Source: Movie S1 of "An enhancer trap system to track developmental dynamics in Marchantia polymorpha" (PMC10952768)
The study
The authors insert a reporter at random places in the genome of the liverwort Marchantia polymorpha. Nearby enhancers can switch the reporter on, giving lines that label particular cells or regions. They follow these lines as the plants grow.

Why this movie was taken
It follows one line, ET239-P64, in a live gemma (a small, flat clonal propagule), from its removal from the gemma cup (0 h). No added treatment is stated. Yellow is nuclear-targeted mVenus, the enhancer-dependent reporter; grey is chlorophyll autofluorescence. The line also carries a red membrane marker (mScarlet), but that channel is removed here. Single panel. The paper's usual orientation puts the stalk scar at the bottom and the two apical notches (growth regions) at left and right. The paper describes large polygonal rhizoid precursors in the gemma centre. The printed clock runs from 0 to 66 hours over 23 frames, so about 3 h per frame. Scale bar 100 µm. Probably confocal, as for the paper's other gemma images.

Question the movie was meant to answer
Where is the reporter signal in the gemma, and how do its distribution and the shape of the gemma change, if at all, during growth?

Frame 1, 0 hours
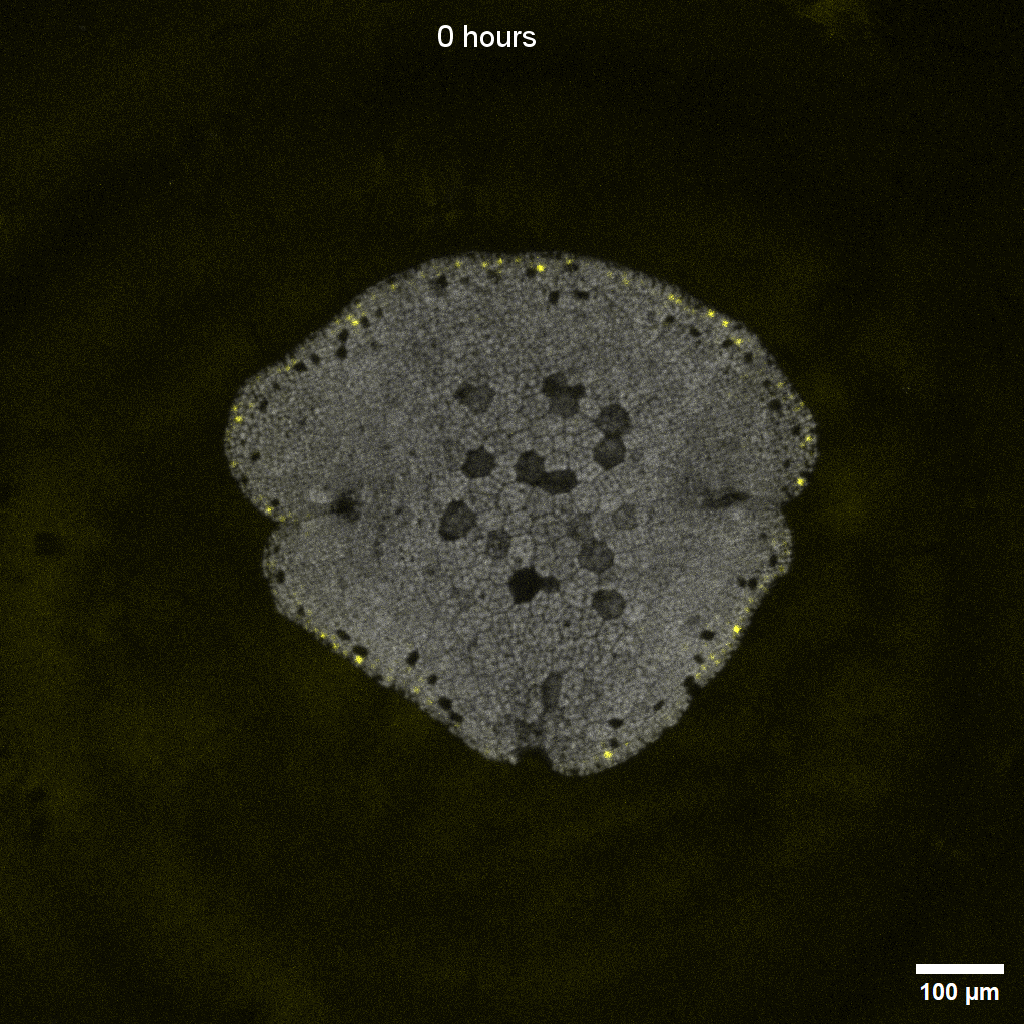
A Marchantia gemma is a small clonal plantlet built to wait: inside the cup its growth is held in check, and removal lets the two notches resume producing cells while central precursors grow out as rhizoids. Here it has just left the cup and is still compact, about 670 µm across, with a shallow notch on each flank and the stalk scar at its base. Chlorophyll shows a sheet of small, tightly packed green cells. The large polygonal cells in the centre, poor in chlorophyll, are the rhizoid precursors, and none has visibly elongated. Smaller dark cells just inside the margin are probably oil body cells, which typically sit there in gemmae.

In this line a nearby enhancer drives nuclear mVenus, so each spot marks a cell where that enhancer is, or recently was, active; a stable protein can outlast transcription. The reporter is already on in the outermost cells around much of the perimeter, brightly in a few nuclei and faintly in others, while the interior and rhizoid precursors show no clear signal. The enhancer therefore seems to read margin identity rather than meristem identity. The experiment now asks whether that edge pattern persists once notch growth makes new margin.

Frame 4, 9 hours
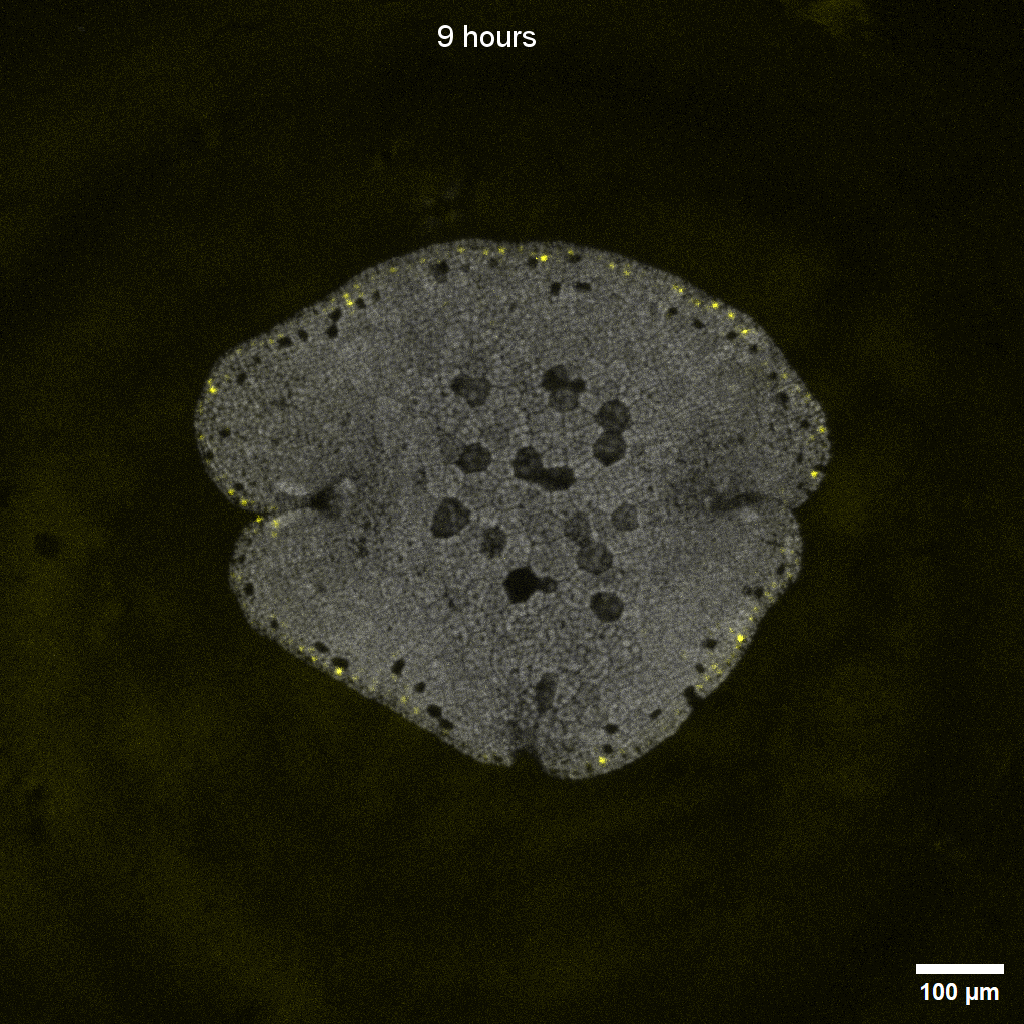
The gemma has begun to grow out, and growth is strongest in the tissue flanking the notches. It widens from about 670 to 720 µm along the notch-to-notch axis but gains only 3-4% from base to top, and spacing among the central rhizoid precursors rises by a similarly small amount, about 4%. The lobes around one notch advance further than those opposite and bulge past its mouth. Such gradual early growth probably comes mostly from turgor-driven expansion of existing cells; divisions cannot be resolved here. The precursors still show no clear outgrowth.

mVenus stays at the margin: the same bright nuclei can be followed as they ride outward with the edge, so the reporter has not spread inward. At the mouth of the faster-growing notch, where one spot was clear at first, several nuclei now show signal, emerging from about 3 h. The enhancer may be switching on in edge cells there, though unfolding of the lips into focus could also reveal nuclei already labelled.

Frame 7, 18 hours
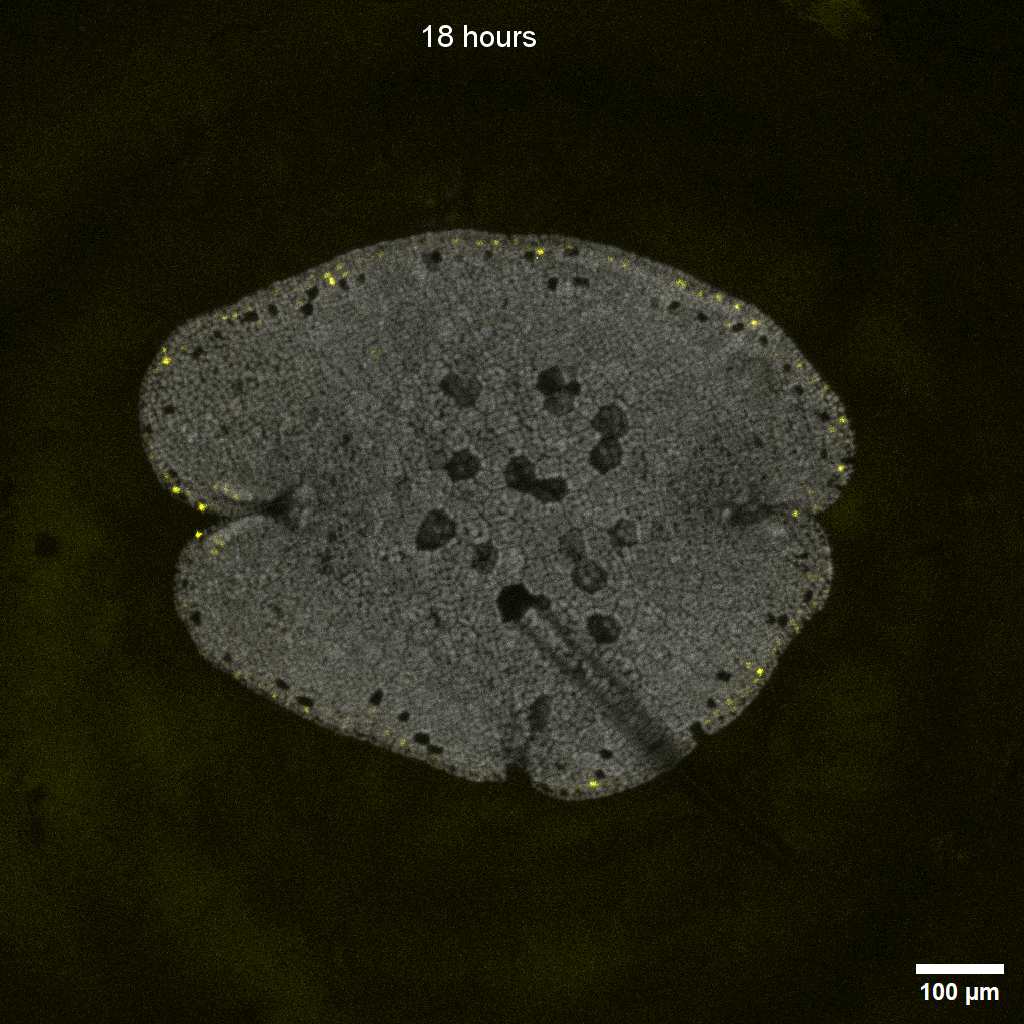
The first rhizoid has launched. The darkest central precursor shows a short bulge at 12 hours, a tube roughly 180 µm long by 15, and one about 400 µm long, reaching past the margin, by 18. Known to tip-grow, rhizoids confine wall expansion to their apex; here one cell adds at least 50 µm per hour, seen mainly as a chlorophyll-poor shadow over the green sheet. The other precursors remain without visible tubes, so release is not synchronous.

The thallus still grows anisotropically, about 12% wider and 6% taller, again fastest at the more advanced notch. Precursor spacing now rises some 7–9%, so the centre expands too.

mVenus remains near the edge and absent from the rhizoid. Two bright nuclei at that notch's mouth move about twice as far apart, indicating local growth between them. Behind the outermost nuclei of this notch's lips, a few fainter nuclei now lie on a chlorophyll-bright ridge roughly 20 µm further in. They may be the start of a second margin edge, or margin cells on another face of the folded lip. A bright nucleus on the basal flank fades, possibly because enhancer activity falls or the nucleus leaves focus.

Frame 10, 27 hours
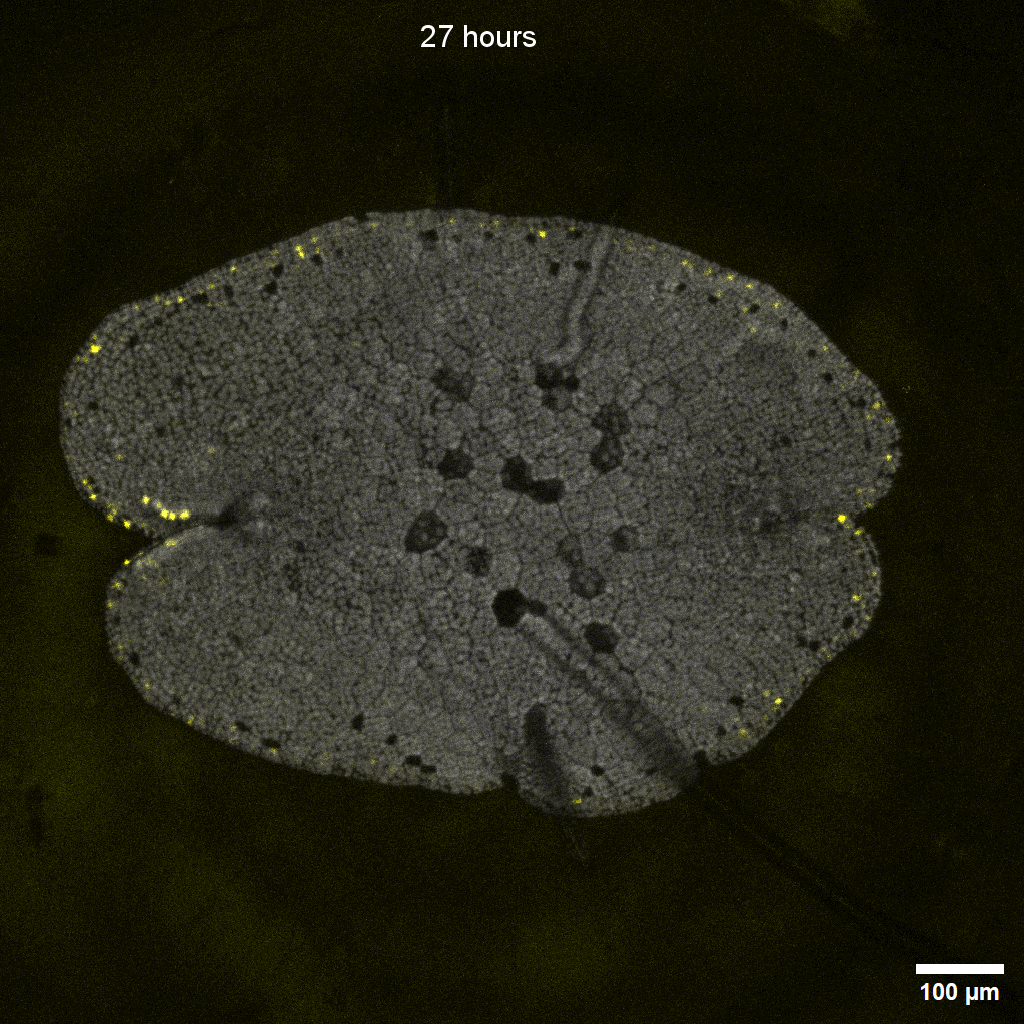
The gemma builds out its notch flanks, and a second row of margin-like cells lights up inside the first at the faster notch. On the apical-side lobe, faint nuclei on a chlorophyll-bright ridge brighten strongly by 24-27 hours, while a separate outer row still marks the lobe's outline beyond them. Another movie of this line is described as showing such a second row where the thallus splits in depth, and gemma notches become dorsoventrally asymmetric after 1-2 days (PMC11634034). The lobe edge is therefore probably separating into upper and lower margins; this single view does not resolve depth. The pit stays unlabelled. One faint nucleus also appears deep in the lobe by 27 hours.

Width gains about 18%, up from 12%, but height only 6% and precursor spacing 4-6%, so the centre takes little part. The faster notch's pit deepens by nearly a third. Small cells near the notches suggest division there, although none is resolved.

More rhizoids emerge: one beside the stalk scar, and one from an apical-side precursor, visible at 24 hours and at the margin by 27. A third tip passes the apical margin at 27 hours with no tube across the visible face, so it probably grew along the hidden side; gemma rhizoids form on both surfaces (PMC11634034). None shows clear mVenus.

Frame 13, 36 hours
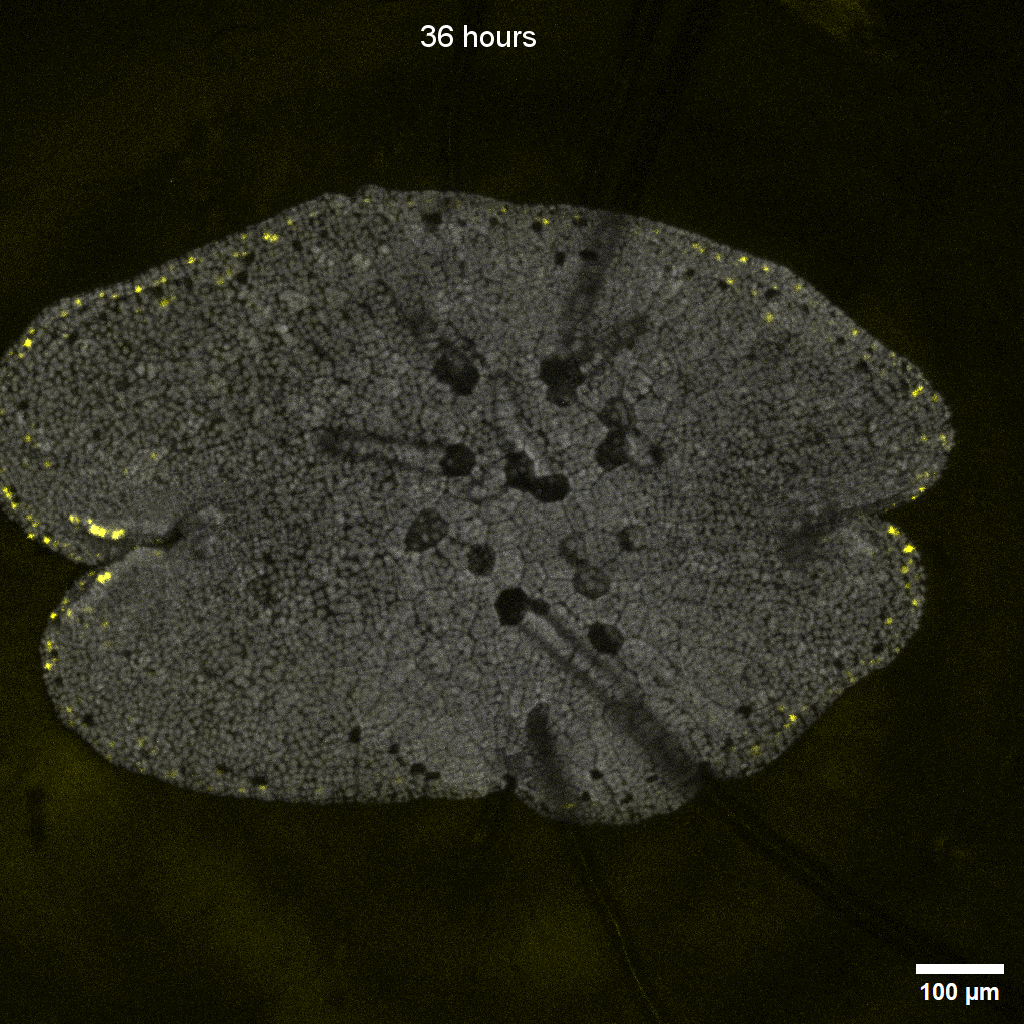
The gemma enters a broad phase of rhizoid release while both notches go on moving away from the centre. Between 33 and 36 hours at least five new tubes or stubs appear among the central precursors, one reaching about 150 µm, whereas others nearby remain polygonal; precursors probably share a developmental or hormonal cue but reach readiness separately. The stalk-side rhizoid has grown beyond the field.

Central precursor spacing rises only about 2-4% and height about 5%, yet width increases at least 13% (one lobe now reaches the field edge). Tissue between the centre and the faster notch's pit lengthens by roughly a quarter, so notch-derived cells probably build the thallus behind the pit as well as its lobes.

The second, inner row of mVenus nuclei now forms on the faster notch's basal lobe too, opposite the bright apical-side row. On both lobes the outer row stays lit, and on the apical side the two rows now lie some 30-40 µm apart in projection, as expected if the lobe edge is splitting into upper and lower margins. At the opposite notch only the outer edge of the basal lobe brightens clearly. One or two weak nuclei sit far inside the faster notch's apical lobe, well away from either row. The new rhizoids remain without clear signal.

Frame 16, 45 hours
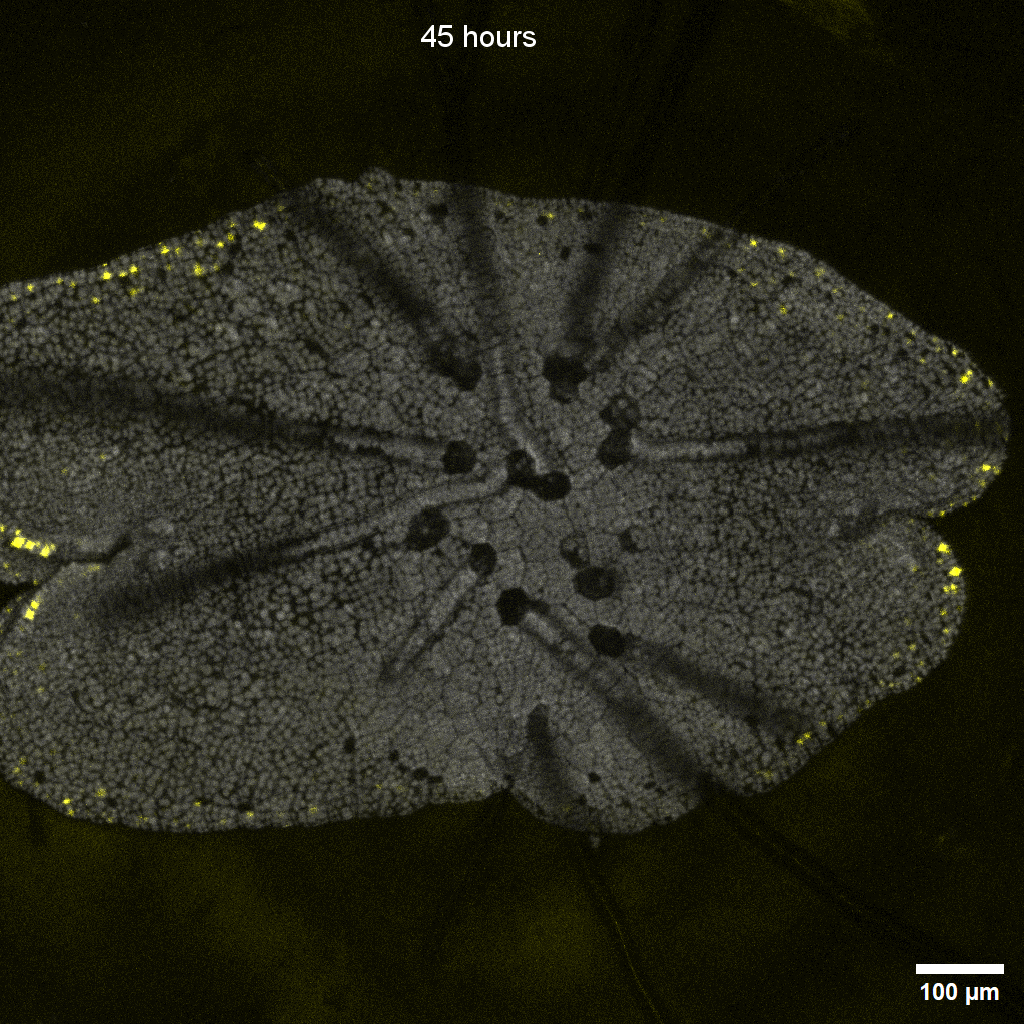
The rhizoid system goes from a few tubes to a radiating set, as most remaining central precursors are now growing. Single rhizoids lengthen by about 50 µm per hour or more: the one heading for the faster notch's apical lobe leaves the field by 42 hours, and another goes from about 150 µm at 39 hours to nearly 450 µm. Two more precursors toward the base follow, both with clear tubes by 42 hours. A few stay polygonal, so competence or timing still differs between neighbours.

The precursors keep almost the same spacing (1-2% change), so the centre has nearly stopped expanding. Tissue between it and the faster notch's pit still lengthens by about 20%, placing growth near the notches, although that notch's lobes now leave the field.

mVenus stays strongest in the inner rows of the faster notch and absent from rhizoids; faint nuclei nearer the pit suggest that the basal inner row is being extended from the notch. The slower notch follows: its basal lobe's outer row strengthens, and a first nucleus lights up on a ridge about 40 µm inside it. Older margin responds as well. On the faster-notch half's apical flank, nuclei just inside the edge, beside dark cells, brighten between 36 and 42 hours, so activation is not confined to new notch tissue.

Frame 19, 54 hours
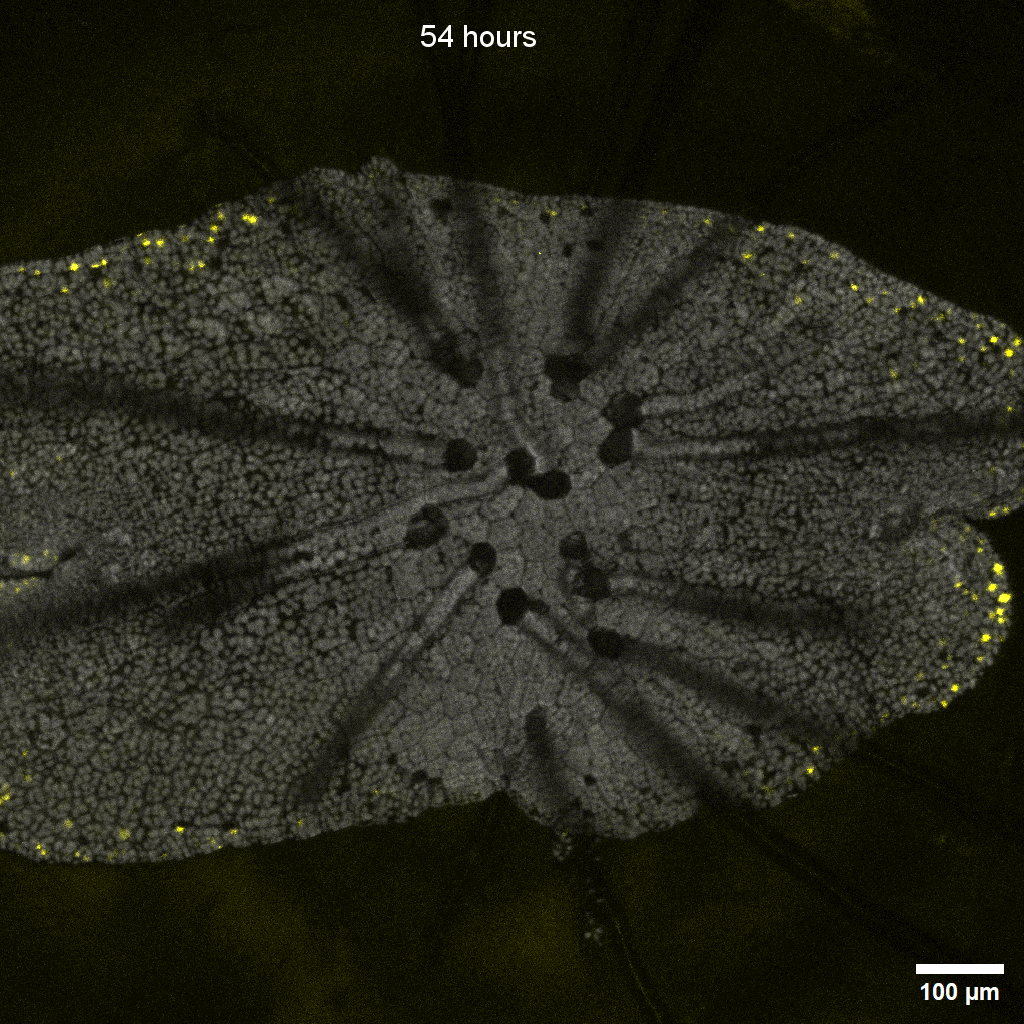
The slower notch now builds its own second margin row. On its basal lobe, the inner ridge goes from one mVenus nucleus to a line of about four, roughly 40 µm inside the outer edge, while the outer row also gains bright nuclei. The sequence seen first at the other notch is thus repeated here, consistent with this lobe edge too splitting into upper and lower margins. At the faster notch the brightest nuclei ride out of the field, so its apparent dimming is not shut-off; new nuclei light up on both lips closer to its pit.

Both pits move outward by roughly 50-60 µm, while the central precursors keep their spacing and the stalk-scar region hardly shifts. Growth remains focused around the notches, with the centre acting as an almost static anchoring zone.

Late precursors join in. Two facing the slower notch show a stub and a short tube by 48 hours and reach roughly 150 and 280 µm by 54; a large one facing the faster notch also launches at about 48 hours, and a smaller one starts a curved tube around its neighbour by 51-54. Elongation varies: another basal rhizoid adds only about 17 µm per hour in projection. Rhizoids remain without clear mVenus.

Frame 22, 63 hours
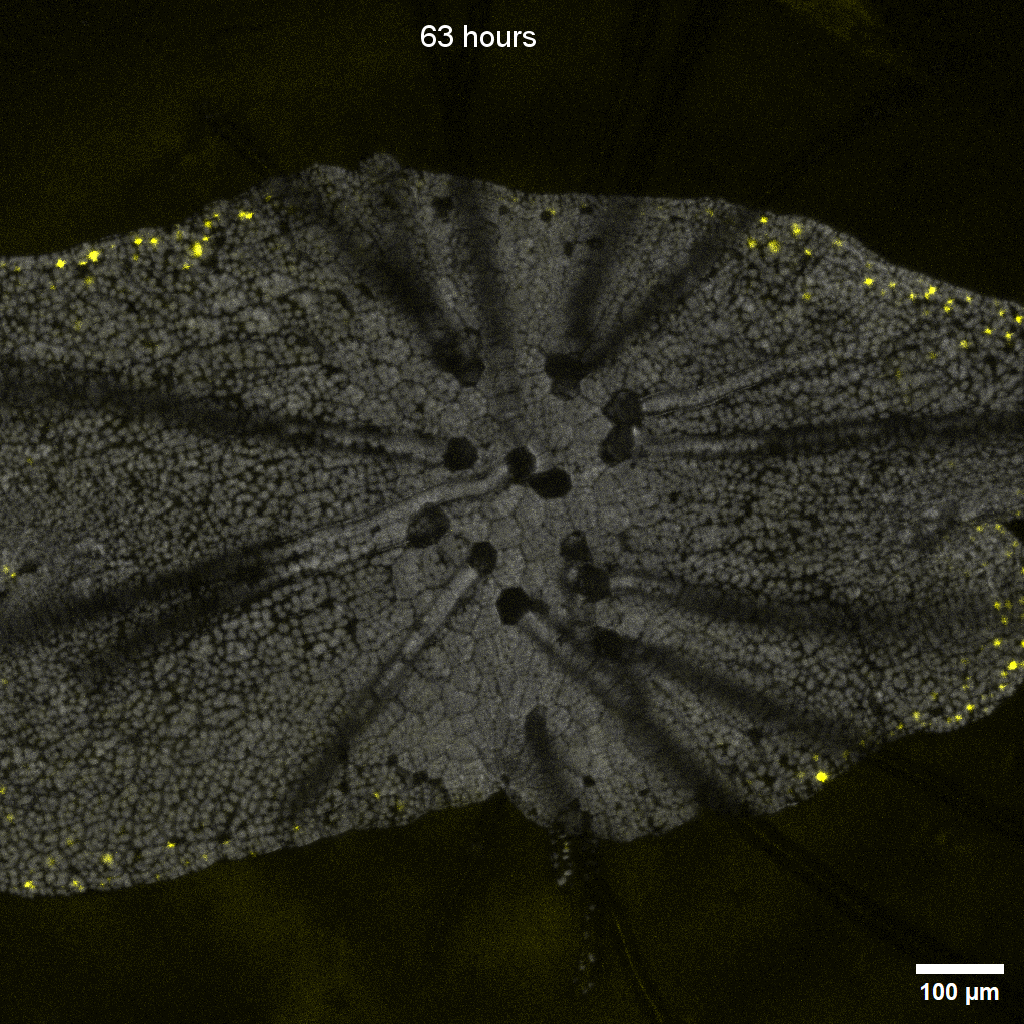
The slower notch keeps pace with the other: both pits advance roughly 45-60 µm again while the central precursors stay put. The thallus also broadens away from the midline: on the faster notch's basal side the margin moves outward some 30-40 µm, probably as young lobe tissue expands.

More older margin cells raise mVenus. An apical-side cluster on the slower-notch half goes from faint to bright, mainly at 57-63 hours. A nucleus on that half's basal flank, already rising at 54 hours, brightens further to 60, and one just inside the opposite apical flank turns bright at 60. Such scattered, stepwise rises suggest local changes in cell state rather than only position beside a notch, though the margin nearest the midline stays mostly dim. The slower notch's inner row persists, and faint nuclei extend along the basal lip toward its pit, while that lobe's brightest outer cells are leaving the field.

The late rhizoid facing this notch grows from about 280 µm to at least 450 µm, reaching the field edge, and the small curved one bends toward the base across its neighbours. Both stay without clear mVenus.

